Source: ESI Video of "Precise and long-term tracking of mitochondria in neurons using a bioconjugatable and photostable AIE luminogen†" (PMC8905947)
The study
The authors made a small fluorescent dye, TPAP-C5-yne, whose emission is stronger in aggregates and in low-polarity surroundings. A cationic pyridinium group is meant to direct it to mitochondria, and an activated alkyne is meant to bond it covalently to amines there. They test it as a mitochondrial dye in HeLa cells and in primary rat hippocampal neurons.

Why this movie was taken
It belongs to the live-imaging test of the dye in neurons. Live primary rat hippocampal neurons stained with TPAP-C5-yne (shown in yellow, the only channel) were filmed on a confocal microscope. Single panel. The text gives one image every 10 s; the printed clock runs from 0 to 04:03.278 (read as min:s), which fits about 25 distinct images, each repeated in the file. Scale bar 10 µm. No treatment is mentioned. Dye concentration and culture age for this movie are not stated.

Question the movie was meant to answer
With this dye, can individual mitochondria be followed over a few minutes in live neurons, and what, if anything, do they do?

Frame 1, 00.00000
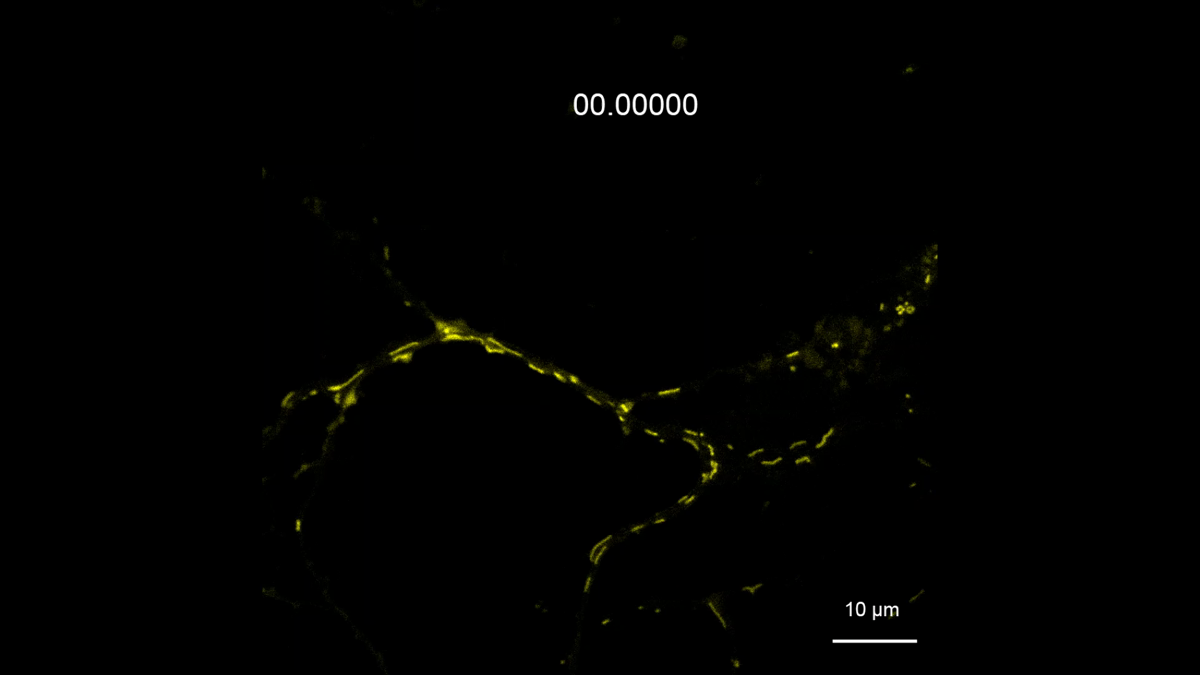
These are the processes of living hippocampal neurons, with mitochondria strung along them as separate rods, mostly about 1–4 µm long. In the thinner neurites the mitochondria lie nearly end to end with dark gaps between them. In the thicker stretches and bends two or more run side by side, and at branch points they cluster amid a more diffuse signal, which may be mitochondria out of focus or dye on other membranes. A hazy region with scattered puncta is probably part of a cell body or a thick process lying mostly out of the focal plane. Without markers, axons and dendrites cannot be told apart.

Neurons need mitochondria far from the soma for ATP supply and calcium buffering. In other work, kinesin and dynein, coupled through Miro and TRAK, carry them along microtubules at roughly 0.1–1 µm/s, while most stay docked at any one time. Images every 10 s should therefore reveal movers as jumps of one to several micrometres against a stationary majority.

The rods are elongated rather than swollen or rounded, which argues against severe stress at the start. TPAP-C5-yne probably accumulated through the negative membrane potential, but covalent attachment could hold it there, so brightness is not a direct readout of potential. Motion cannot be judged from one frame.

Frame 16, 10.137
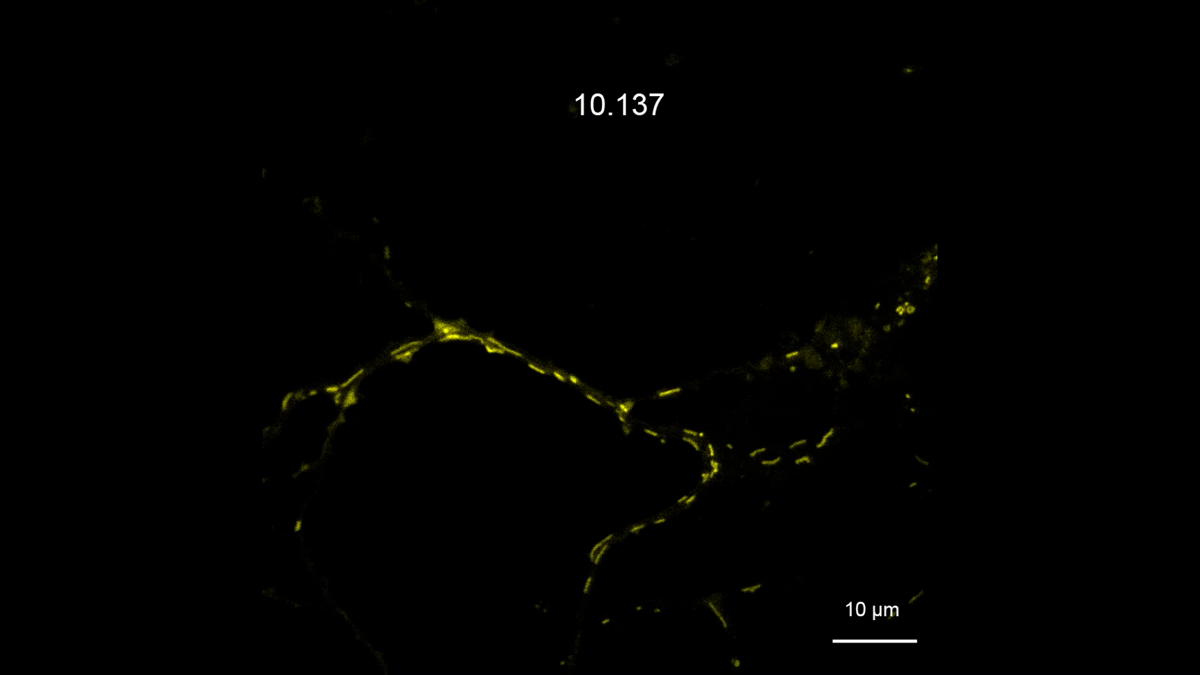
Nearly all the mitochondria in these neurites stay docked over the first 10 s. Along the main process, around its bend and in the neighbouring string of rods, each can be matched one to one with its earlier self, with no clear jump of a micrometre or more. A mitochondrion carried steadily at typical motor speeds would have moved 1–10 µm, so these are probably held in place, perhaps by anchors such as syntaphilin in axons or by actin tethers, neither of which is labelled here. One interval cannot exclude pausing movers.

The small changes are local. A few puncta beside the hazy, soma-like region shift by less than about 1 µm, and a short, bent mitochondrion in a lower neurite looks straighter. These could be wobble, brief motor tugs or slight focus changes. The rods keep their elongated shape, with no widespread swelling or fragmentation and no general loss of dye.

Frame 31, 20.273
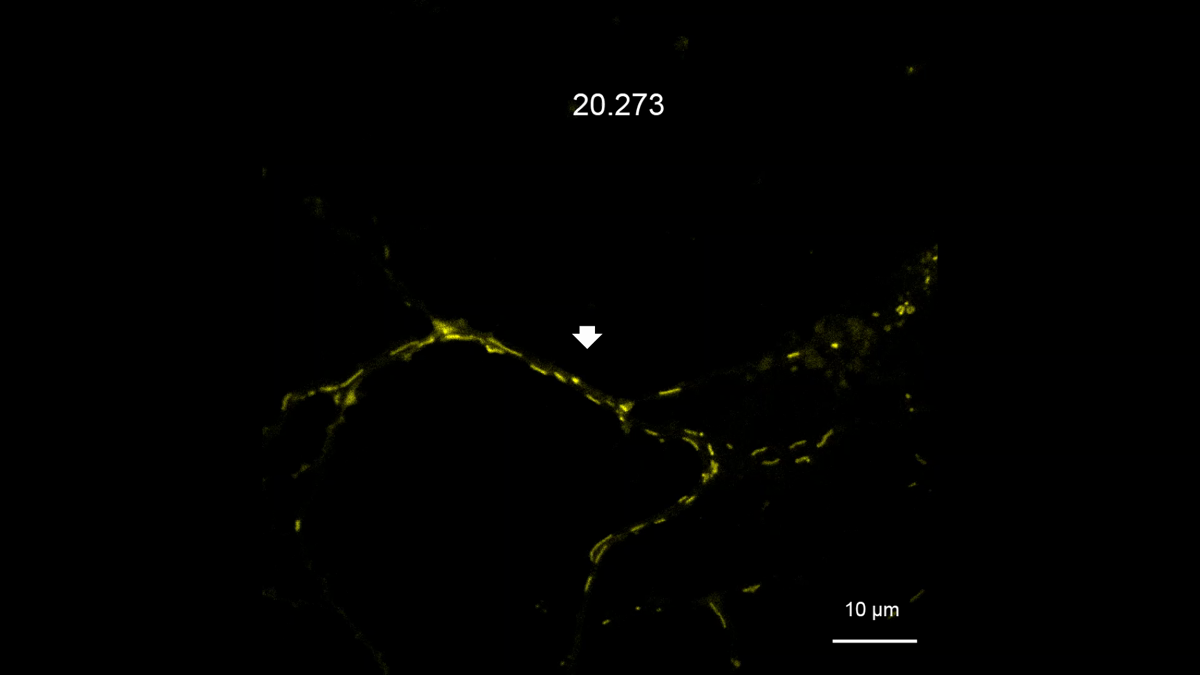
Transport becomes visible in these neurites. Beside the upper branch point, where two mitochondria lay side by side, the bright body of the lower one has run about 3.3 µm toward the branch in 10 s, or roughly 0.33 µm/s. It now lies beyond its partner's tip, nearly closing the gap to the branch, and only a dim blur remains at its old site. The partner has not moved, so neurite drift and a general focus change are unlikely. Motor-driven sliding along a free track beside a docked neighbour is the best reading. Contact this close is not proof of fusion.

In a side arm of the branch point at the far end of the main process, a short, bright rod is stretching. Its outer end reaches about 0.7 µm further along the arm as the rod becomes longer and dimmer, which a pull on one end would do.

The authors' arrow marks the stretch near the next branch point, where the short mitochondria have shifted by only about 0.2–0.3 µm, too little to separate a motor tug from wobble. A punctum near the hazy, soma-like region has moved by about 1 µm. Most others keep their positions and elongated shape.

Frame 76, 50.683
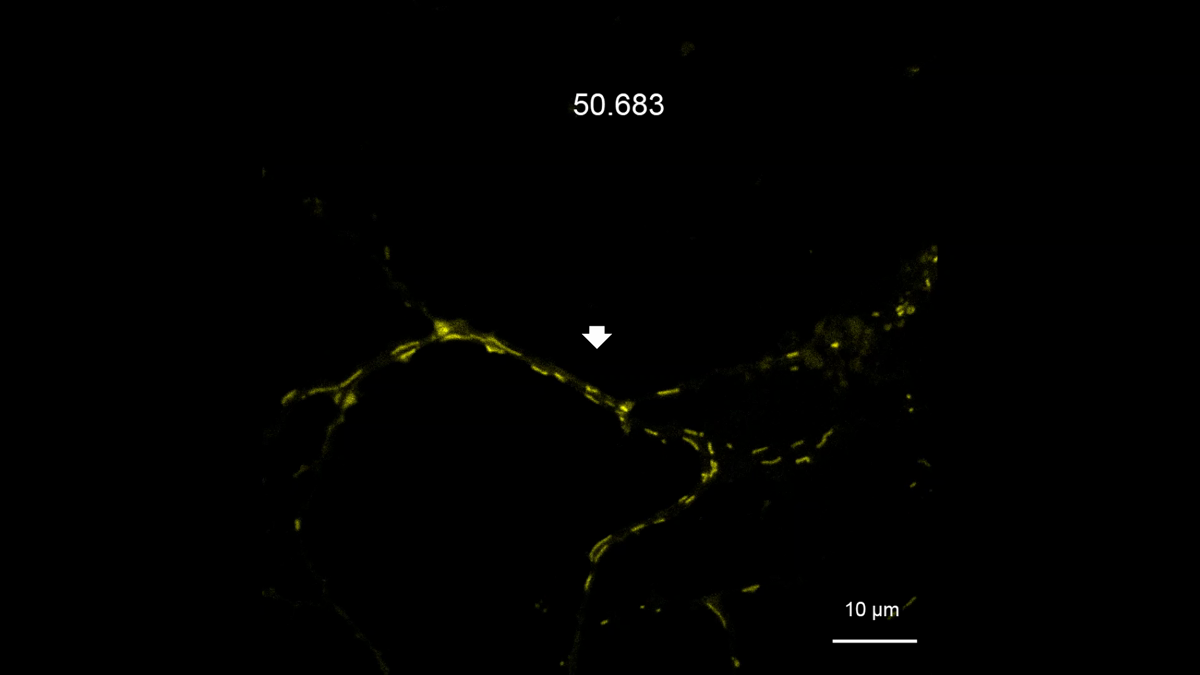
Two mitochondria in the main process show directed movement, one outward and one back. The short, bright organelle under the arrow stays near its site through 40 s, tipping about 0.3 µm away from the next branch point at the last moment. By 50 s that site is empty and it lies about 2.5 µm toward the branch, beside a mitochondrion that has not moved. That is roughly 0.24 µm/s, which fits motor-driven transport better than diffusion or wobble. Without knowing the process's polarity, direction cannot tell kinesin from dynein. Its immediate neighbours hold their places, so the neurite has not drifted.

Beside the upper branch point, the mitochondrion that ran out returns to its starting place, about 1.8 µm by 30 s and 1.4 µm more by 40 s. An opposing motor, or recoil on a tether, would bring it back.

In the far-end side arm, the stretching rod has thinned to about 3 µm and since 30 s has met a punctum further along the arm. Continuous signal does not prove that the two fused. Most other mitochondria remain docked and elongated.

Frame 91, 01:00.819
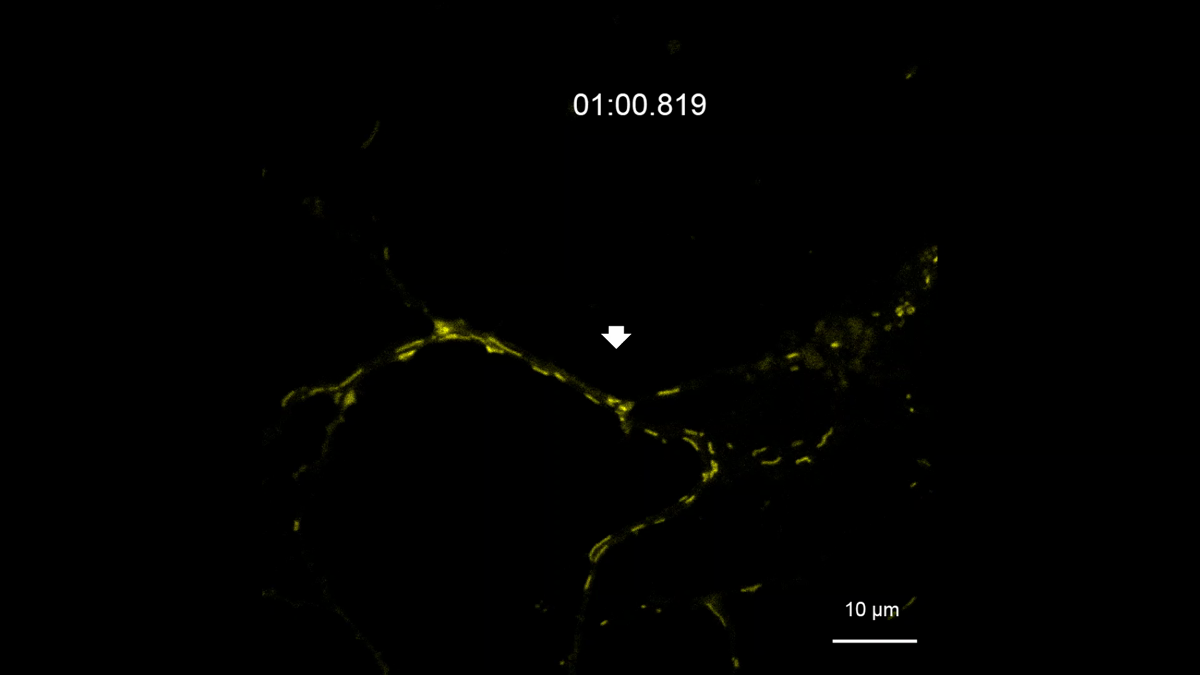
The travelling mitochondrion keeps going in the same direction and now reaches the edge of the next branch point. The site it shared with its docked neighbour at 50 s now holds only that neighbour, and a short, bright organelle lies about 2.9 µm further along, under the authors' moved arrow. That is about 0.29 µm/s, slightly faster than the previous step. Two successive runs the same way strengthen the case for motor-driven transport along microtubules. They also show that lying beside the neighbour was a passing position, with no sign of lasting fusion or docking there. The docked mitochondrion did not move, so the mover probably ran on a free track beside it.

Whether it will stop at the branch or enter one of its arms is not yet clear. In the far-end side arm, the thinned, stretched mitochondrion now shows a dim gap along its length. It may be dividing, or two touching organelles may be easing apart. A faint rod, about 3 µm long, has appeared far from the main process; it may have been transported in or just come into focus. Most others remain docked and elongated.

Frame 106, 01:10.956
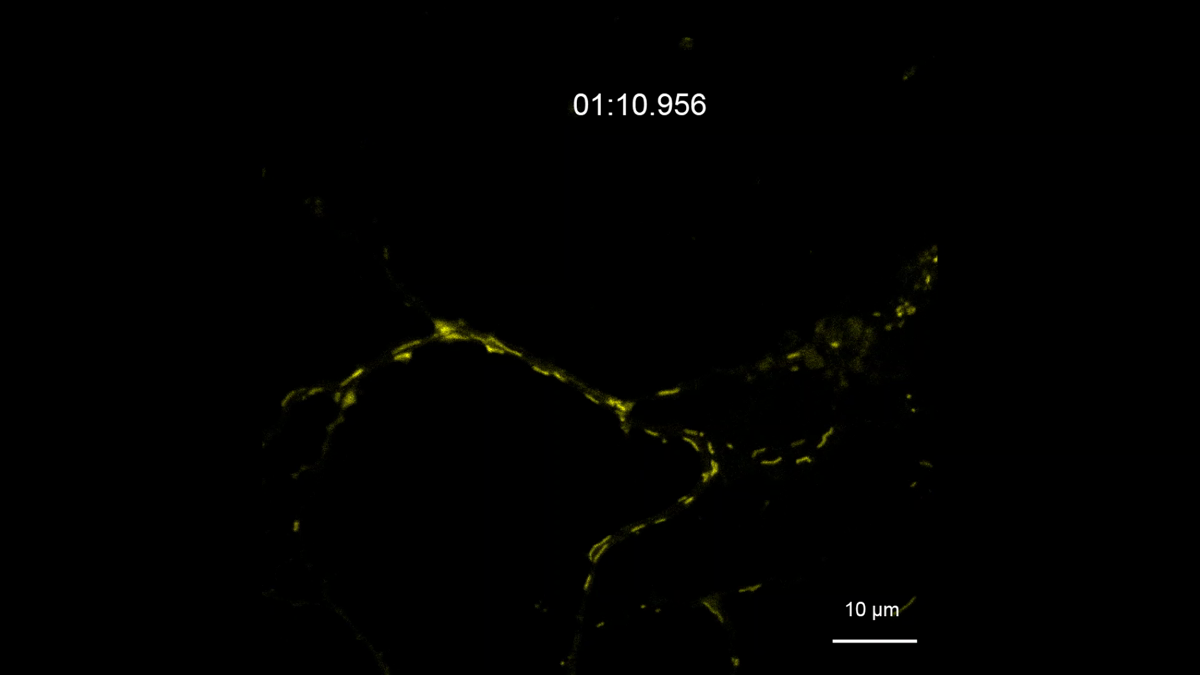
The travelling mitochondrion has slowed at the branch point while a second one has probably set off at the far end of the main process. After two runs of about 2.5–3 µm, the first advances by less than about 1 µm and blends with the cluster at the branch; no mover has emerged in either arm. Branch points are places where microtubule tracks meet and the motors may stall, switch tracks or hand the cargo to an anchor, but 10 s cannot separate a pause from docking. Merged signal also does not show fusion.

In the far-end side arm, the inner piece of the stretched mitochondrion has gone, leaving the outer piece in place. In the same 10 s, one end of the thin strand in the main process has become about twice as bright, without the strand shortening. The piece probably ran about 3 µm out of the arm and along the strand, at about 0.3 µm/s, and now overlaps it. That looks like division followed by transport, although two touching mitochondria could also have parted.

A small body beside the lower neurite shifts about 0.5 µm toward it. The faint distant rod has vanished after one image; it could have left the focal plane or passed by. Most others remain docked.

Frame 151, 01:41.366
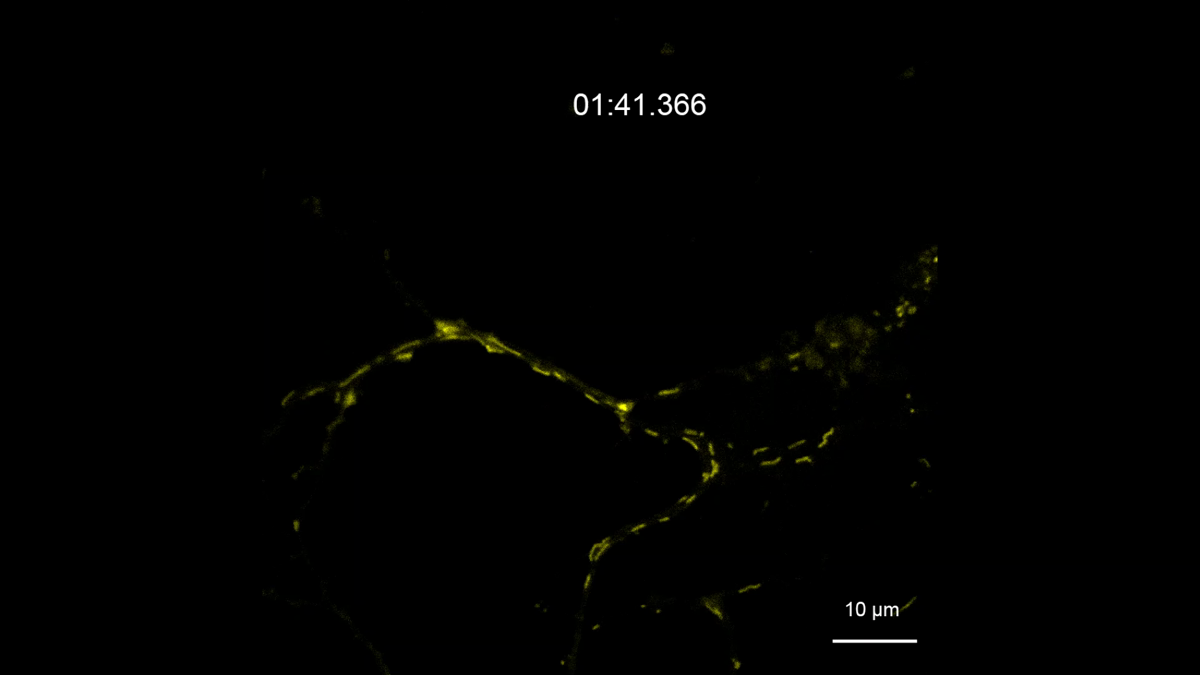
The travelling mitochondrion settles into the branch point gradually rather than halting at once. Its signal still trails about 1 µm back along the main process at 1:21 and 1:31, and condenses into one compact bright spot only at 1:41. No comparable organelle emerges into either arm, so a lasting stop is likely but not yet proven. Stalled motors, opposing pulls at a track junction or capture by an anchor could cause it. In other cultured neurons, local calcium can arrest mitochondria through Miro (PMC4211407), but calcium is not measured here. The spot may combine several overlapping mitochondria, so its brightness shows neither fusion nor a rise in membrane potential.

The probable second mover, which had overlapped the thin strand at the far end, moves on about 1–1.5 µm by 1:21. The strand's doubled brightness is gone and its end now reaches about 1 µm nearer the upper branch point, where it stays through 1:41. That suggests the mover docked end to end with the strand's mitochondrion; the two cannot be resolved.

The small body beside the lower neurite creeps another 0.7 µm toward it in 30 s, while most mitochondria remain docked and elongated.

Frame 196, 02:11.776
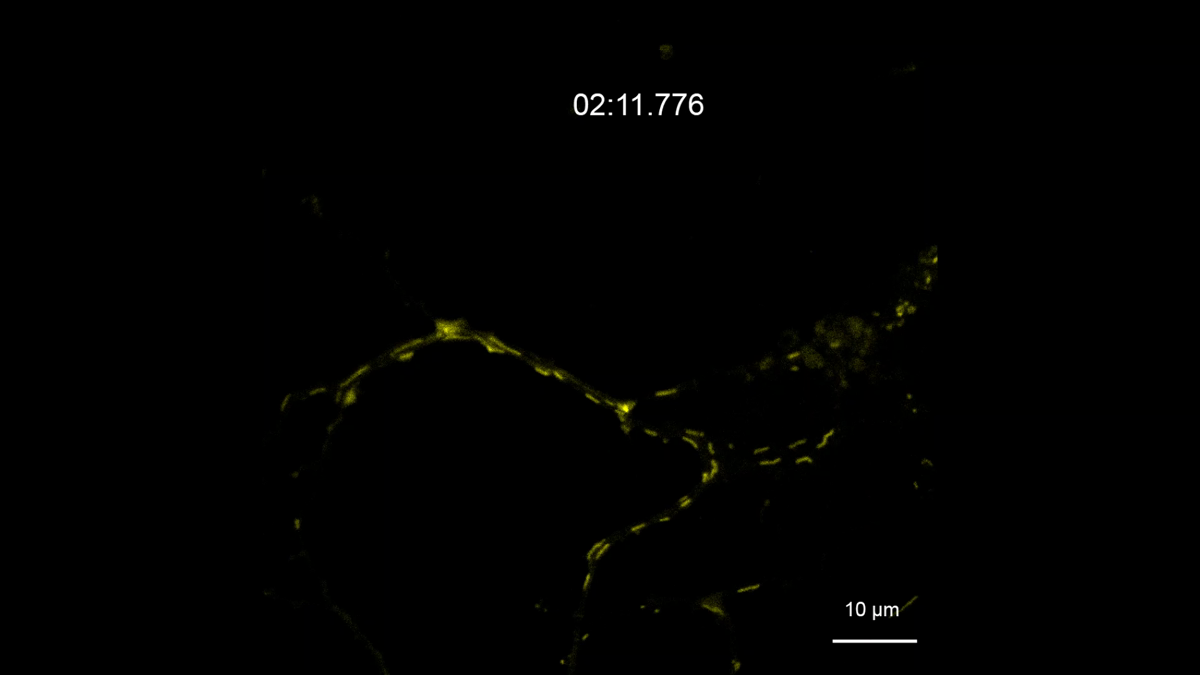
Fast runs have given way to slower, stepwise movement in this interval. The mitochondrion that ran to the branch point has probably stayed there for about a minute: the bright spot holds its place, and no comparable organelle enters either arm. That favours stalling or capture, although it can no longer be separated from the cluster.

Beside the lower neurite, the small body advances about 1.6 µm toward the process, averaging 0.05 µm/s: a step of about 1.2 µm, a slip back of 0.3 µm, then another 0.9 µm. It has now moved nearly 3 µm since 1:01, so tethered wobble is unlikely. Motor pulls broken by pauses would fit, as would carriage by a thin process that the dye does not reveal. Between the two bends, one of two staggered rods slides about 1 µm by 2:01, so that they now overlap side by side. Far to the side, a short rod swings through about 60°, turning without travelling.

At the lower bend, the loop opens into two nearly parallel rods by 2:01 and stays open at 2:11. Probably two mitochondria whose ends touched have eased apart; fission of a ring or a focus change could look the same. Most others remain docked, elongated and stained.

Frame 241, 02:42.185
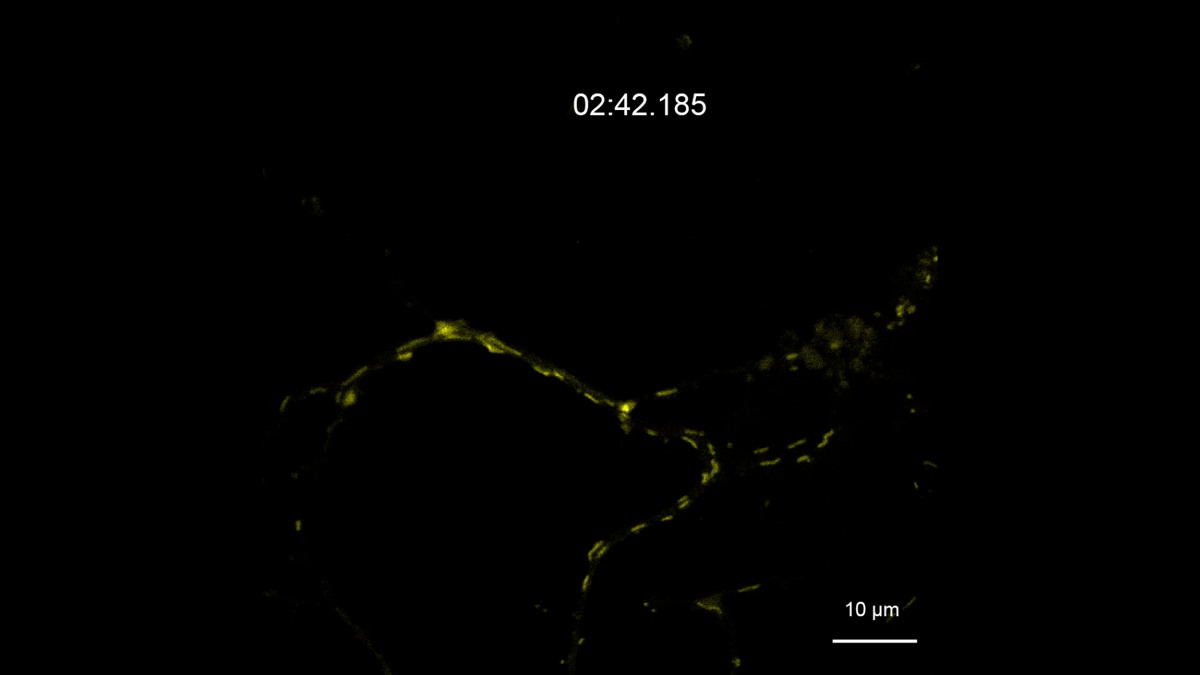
Docking dominates this interval: no mitochondrion makes a run of several micrometres in these neurites. The earlier traveller probably remains in the bright cluster at its branch point, now about 90 s after arriving, and no comparable organelle leaves along either arm. This long halt favours capture or sustained stalling over a short motor pause, though the organelle cannot be resolved from its neighbours.

The small body beside the lower neurite completes its approach. It moves about 0.7 µm more by 2:22, reaches the edge of the process and then holds still through 2:42, after a net advance of nearly 4 µm since 1:01. Stopping where it meets the neurite suggests that it joined or was caught there, but overlap in one focal plane does not show that it entered.

Stationary mitochondria still flex and shift. Far to the side of the main process, a small hooked mitochondrion becomes a straighter rod by 2:32 and stays so at 2:42. Motor pull on one end could uncurl it, but rotation through the focal plane could look the same. At the lower bend, the two rods again lie close together at one end, so their separation looks reversible and I would not call it fission.

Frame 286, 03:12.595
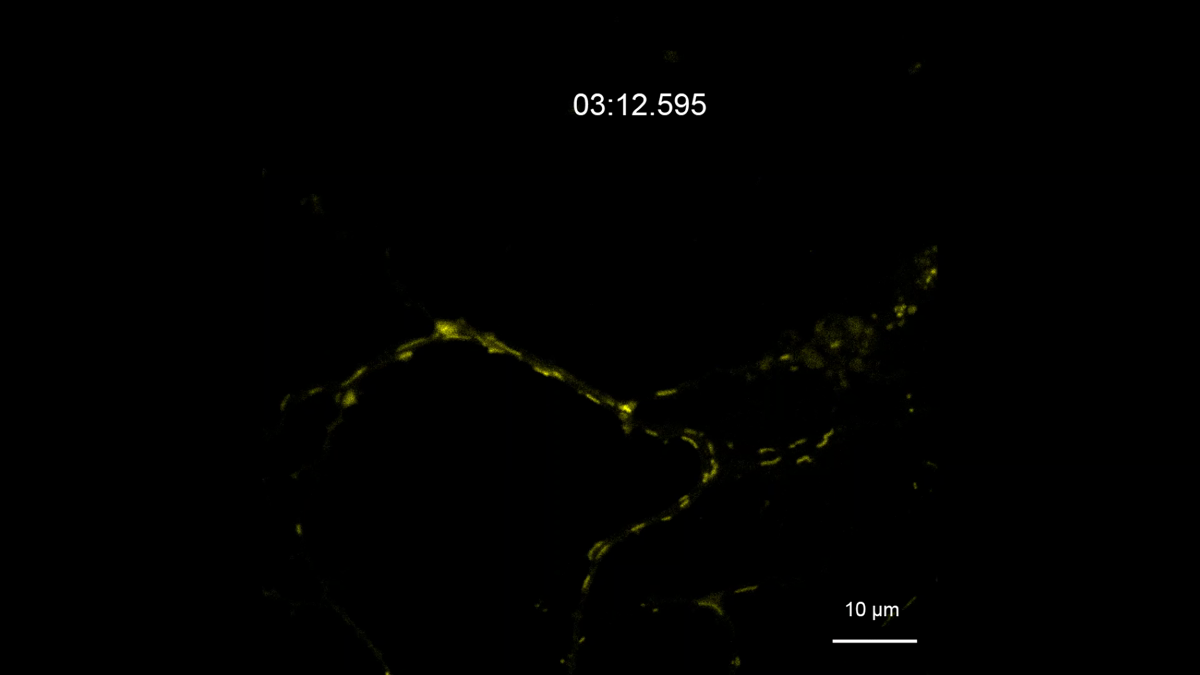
Docking still dominates: between 2:42 and 3:12 no mitochondrion makes a run of several micrometres. The earlier traveller probably remains in the branch-point cluster, two minutes after arriving. The compact bright spot there has spread slightly into a less even shape, which could be organelles shifting within the cluster, but no comparable mitochondrion leaves along either arm. Capture or sustained stalling remains the best reading.

Individual mitochondria creep without travelling. One short rod in the side string shifts about 0.5 µm, and another beside the soma-like region about 0.7 µm, while close neighbours barely move. Such selective nudges suggest weak or opposed motor pulls against anchors, though tethered wobble would also fit.

The hooked mitochondrion that had straightened now dims slightly, favouring rotation or focus change over the motor pull I suggested. At the point where a thin neurite leaves the field, a punctum brightens steadily from 2:52 to 3:12 without moving. An organelle may be edging in there, or focus may be changing. The tip of another body shows at the field edge in a peripheral neurite at 3:12; one image cannot tell whether it is arriving. Most mitochondria stay elongated and stained.

